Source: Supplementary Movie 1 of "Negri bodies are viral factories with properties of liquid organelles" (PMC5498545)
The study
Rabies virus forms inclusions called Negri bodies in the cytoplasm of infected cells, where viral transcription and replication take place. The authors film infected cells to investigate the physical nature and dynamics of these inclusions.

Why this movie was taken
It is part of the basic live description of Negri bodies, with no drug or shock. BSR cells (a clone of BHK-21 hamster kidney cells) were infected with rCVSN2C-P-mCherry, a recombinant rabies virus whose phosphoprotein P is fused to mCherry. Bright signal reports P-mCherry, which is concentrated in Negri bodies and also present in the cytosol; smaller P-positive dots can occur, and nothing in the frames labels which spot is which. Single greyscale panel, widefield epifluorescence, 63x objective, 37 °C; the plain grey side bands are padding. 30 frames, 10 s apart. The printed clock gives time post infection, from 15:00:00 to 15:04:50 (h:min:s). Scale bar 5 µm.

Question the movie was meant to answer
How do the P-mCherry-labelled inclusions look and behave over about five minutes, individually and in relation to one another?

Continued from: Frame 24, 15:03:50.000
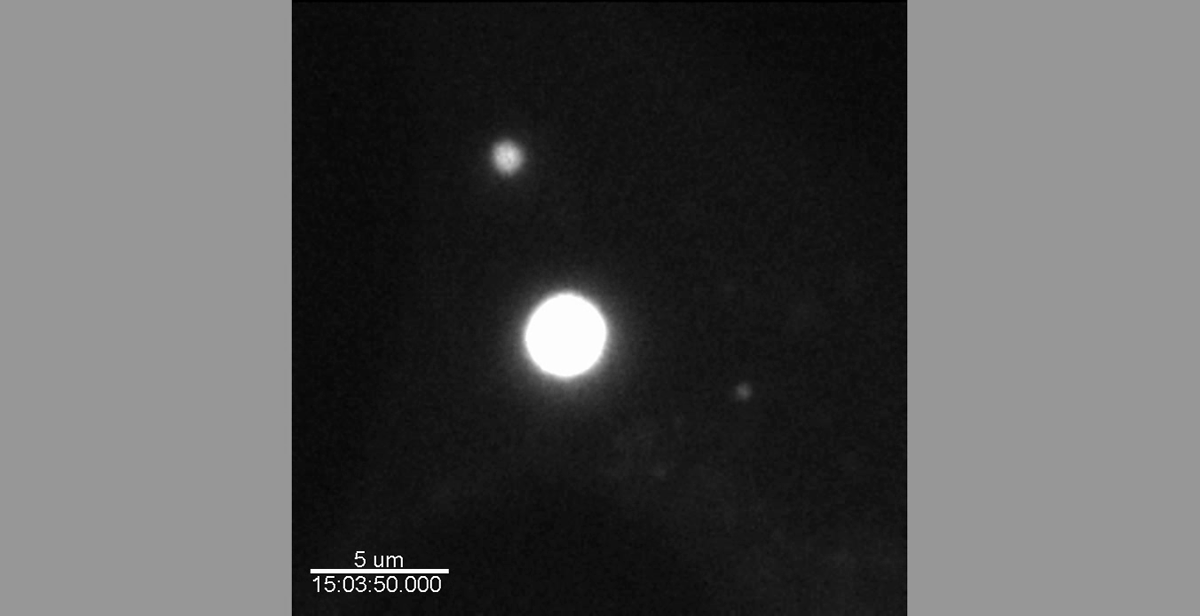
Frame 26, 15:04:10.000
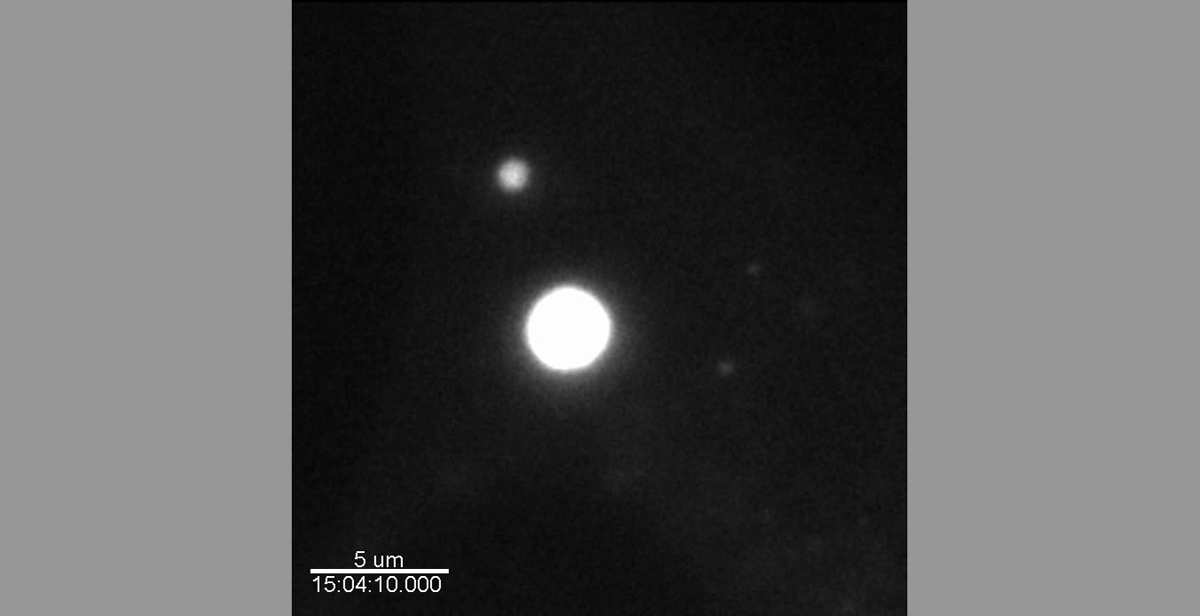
The joined Negri body turns back toward the large one, so the two inclusions are closing on each other after drifting apart. It moves about 0.3 and then 0.5 µm while the large body shifts about 0.3 µm to meet it, and their centres come from 6.8 to 5.9 µm apart. The reversal argues against steady transport outward and fits jostling or shifting local flow. More than a minute after the merger it remains single and compact, with only a passing slight elongation, as fusion predicts.

The large body's outline is briefly flattened on the side toward the joined body, then smooths within 10 s to nearly circular. That again fits a liquid inclusion relaxing under surface tension, though the change is small and a turning solid is not excluded.

The side dot first moves sideways about 0.6 µm, then about 0.8 µm inward, so its approach is intermittent. Another P-positive dot brightens about 7 µm from the large body. A faint trail of positions links it, though not with certainty, to the dot that passed near the large body around the time of the merger and has since drifted outward by nearly 4 µm, so it has probably come into better focus rather than formed anew.

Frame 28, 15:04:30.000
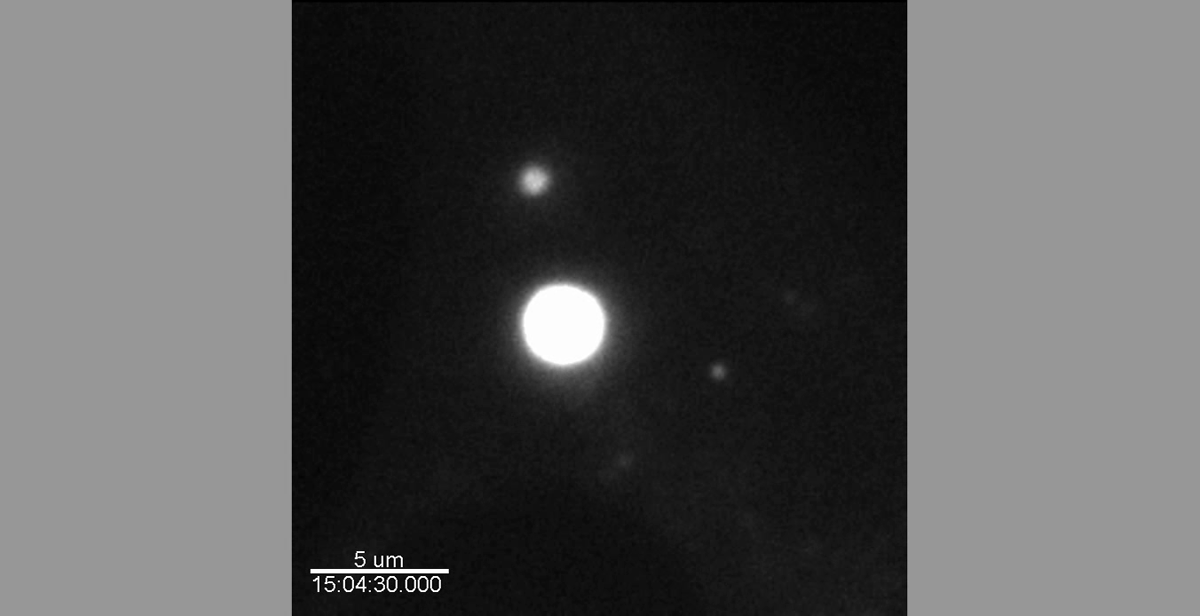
The joined Negri body keeps closing on the large one at first, then turns sideways. It moves about 0.6 µm, mostly inward, while the large body holds still. Over the next 10 s it travels another 0.5 µm, largely around the large body, which shifts about 0.2 µm. Their centres come from about 6.0 to 5.4 µm apart, nearly all in the first step, and over 3 µm still separates their edges. Motion that turns this quickly fits jostling or local flow better than attraction, though motors that switch tracks could also do it.

The joined body remains one compact unit about 100 s after the merger, further supporting fusion. The large body stays within about 4% of circular, as expected of a liquid inclusion at rest, but a stiff sphere would look the same.

The faint dots still go separate ways. The outward-drifting one continues about 1.7 µm further while fading, the side dot keeps its distance, and another brightens between the large body and the nucleus, moving roughly 0.7 µm and partly toward the inclusion, probably as it enters focus.

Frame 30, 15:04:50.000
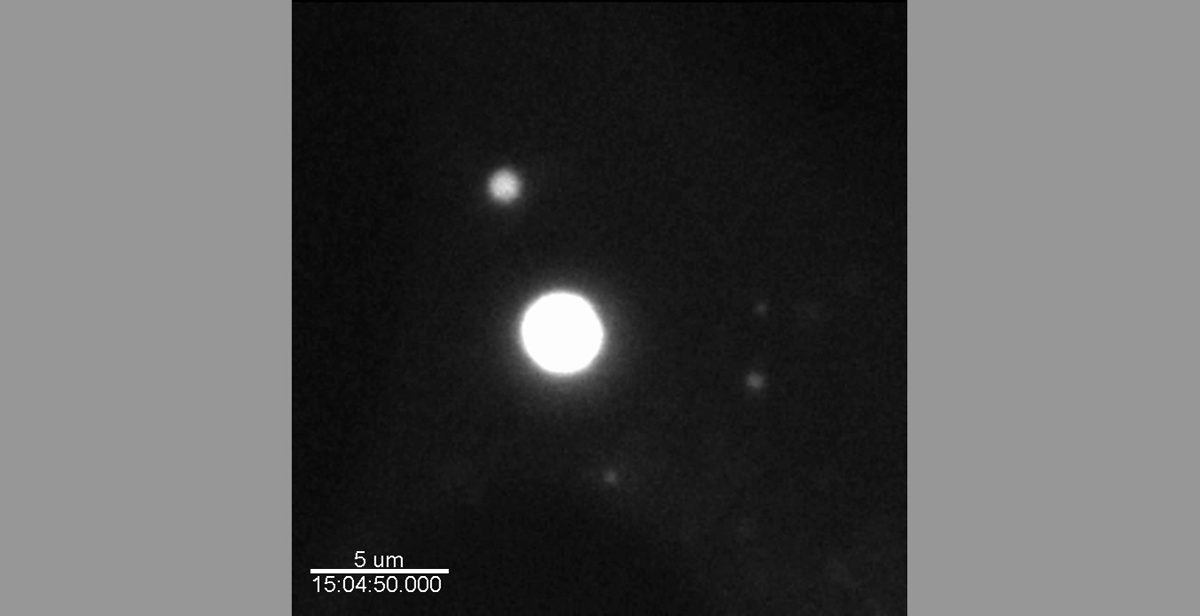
The two inclusions end the movie still separate, because the joined Negri body keeps sliding sideways around the large one instead of closing on it. It moves about 0.7 and then 0.4 µm while the large body shifts 0.1 and 0.2 µm, so their centres go from about 5.4 to 5.8 µm apart. Its earlier approach was therefore not sustained attraction.

The joined body stays round and single two minutes after the merger, as fusion predicts, and the large body is almost circular at 15:04:40 and about 4% elongated along a diagonal 10 s later. Together with the earlier deformations and recoveries, this favours liquid-like inclusions, but it rests on one fusion seen at 10 s intervals and without internal mixing being measured.

The side dot barely moves, then jumps about 1.25 µm outward, while the one that had been drifting outward turns back about 1.2 µm and slows. The dot between the large body and the nucleus comes slightly nearer, then retreats about 0.9 µm toward the nucleus as it sharpens. Such pauses and bursts may reflect intermittent motor transport of nucleocapsids or local flow, though P alone cannot identify these particles.

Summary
Rabies virus gathers P, and by other work also N, L and viral RNA, into Negri bodies where it transcribes and replicates its genome. In this cell at 15:00:00, P-mCherry is concentrated in one large inclusion about 3 µm across, about 4 µm from the probable nucleus, with two bodies under 1 µm, several faint dots and little in the cytosol. The large body shifts only up to 0.3 µm between frames, while smaller bodies wander further and reverse direction. The two small ones approach by 15:01:10, pass within about 1.3 µm at 15:01:40 without joining, and meet again at 15:02:40. By 15:02:50 they form one slightly elongated body, which is round, brighter and broader at 15:03:00 and stays single to 15:04:50. The large body is often 5 to 8% longer than wide, with a turning long axis and a passing blunt corner around 15:01:50. It relaxes from about 8% to 3% between 15:01:00 and 15:01:10, and stretches to about 9% at 15:03:40 before recovering toward round by 15:03:50. The joined body drifts away, approaches, then slides sideways, and never contacts the large one. No steady attraction between inclusions appears.

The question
Negri bodies look compact and nearly spherical, and move independently; when two meet they apparently fuse and round up within about 20 s. The sequence from 15:02:40 to 15:03:00 shows this best, and the frames to 15:04:50 support it because no partner separates again. The joined body is about a quarter wider than each partner, as pooled volumes predict. The large body's distortions and recoveries, clearest from 15:03:30 to 15:03:50, also fit a liquid, but its slow changes of long axis could be simple rotation.

The movie answers clearly how the inclusions look and move, but only partly what they are physically. It has one fusion, at 10 s intervals, in one focal plane, with the large body saturated and no measure of internal mixing. By other work, P recovers after bleaching in Negri bodies but tagged N does not (PMC9767369), so fluid merging of P need not mean that every component mixes quickly.

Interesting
First, the small bodies came within about 1.3 µm at 15:01:40 yet fused only about 70 s later. Depth differences probably kept them apart, but a cytoskeletal or membrane barrier could too. In the study's second fusion movie a small body abuts a large one for about a minute, in projection, and stays distinct, so apparent contact does not guarantee fusion. Confidence in a barrier is low; fast volumetric imaging with actin, microtubule and ER markers would test it.

Second, the large body deforms repeatedly with its projected area nearly constant. Cytoskeletal or organelle forces may be squeezing a soft inclusion. Confidence is moderate that it changes shape, low about the cause. Unsaturated, faster three-dimensional imaging with and without cytoskeletal drugs would separate deformation from rotation and identify the force.

Third, faint P-positive dots pause and jump up to about 1.7 µm in 10 s. They may be nucleocapsids carried along microtubules, which other work reports after their ejection from Negri bodies (PMC9767369); in the study's nocodazole movie similar dots hardly move over 20 s. No ejection is shown here: one particle seen close to the large body had come from outside, and another dot seems to have approached it and then moved away. Confidence is moderate for bursts and low for identity. Labelling N or viral RNA and tracking faster alongside microtubules in this setting would test this.

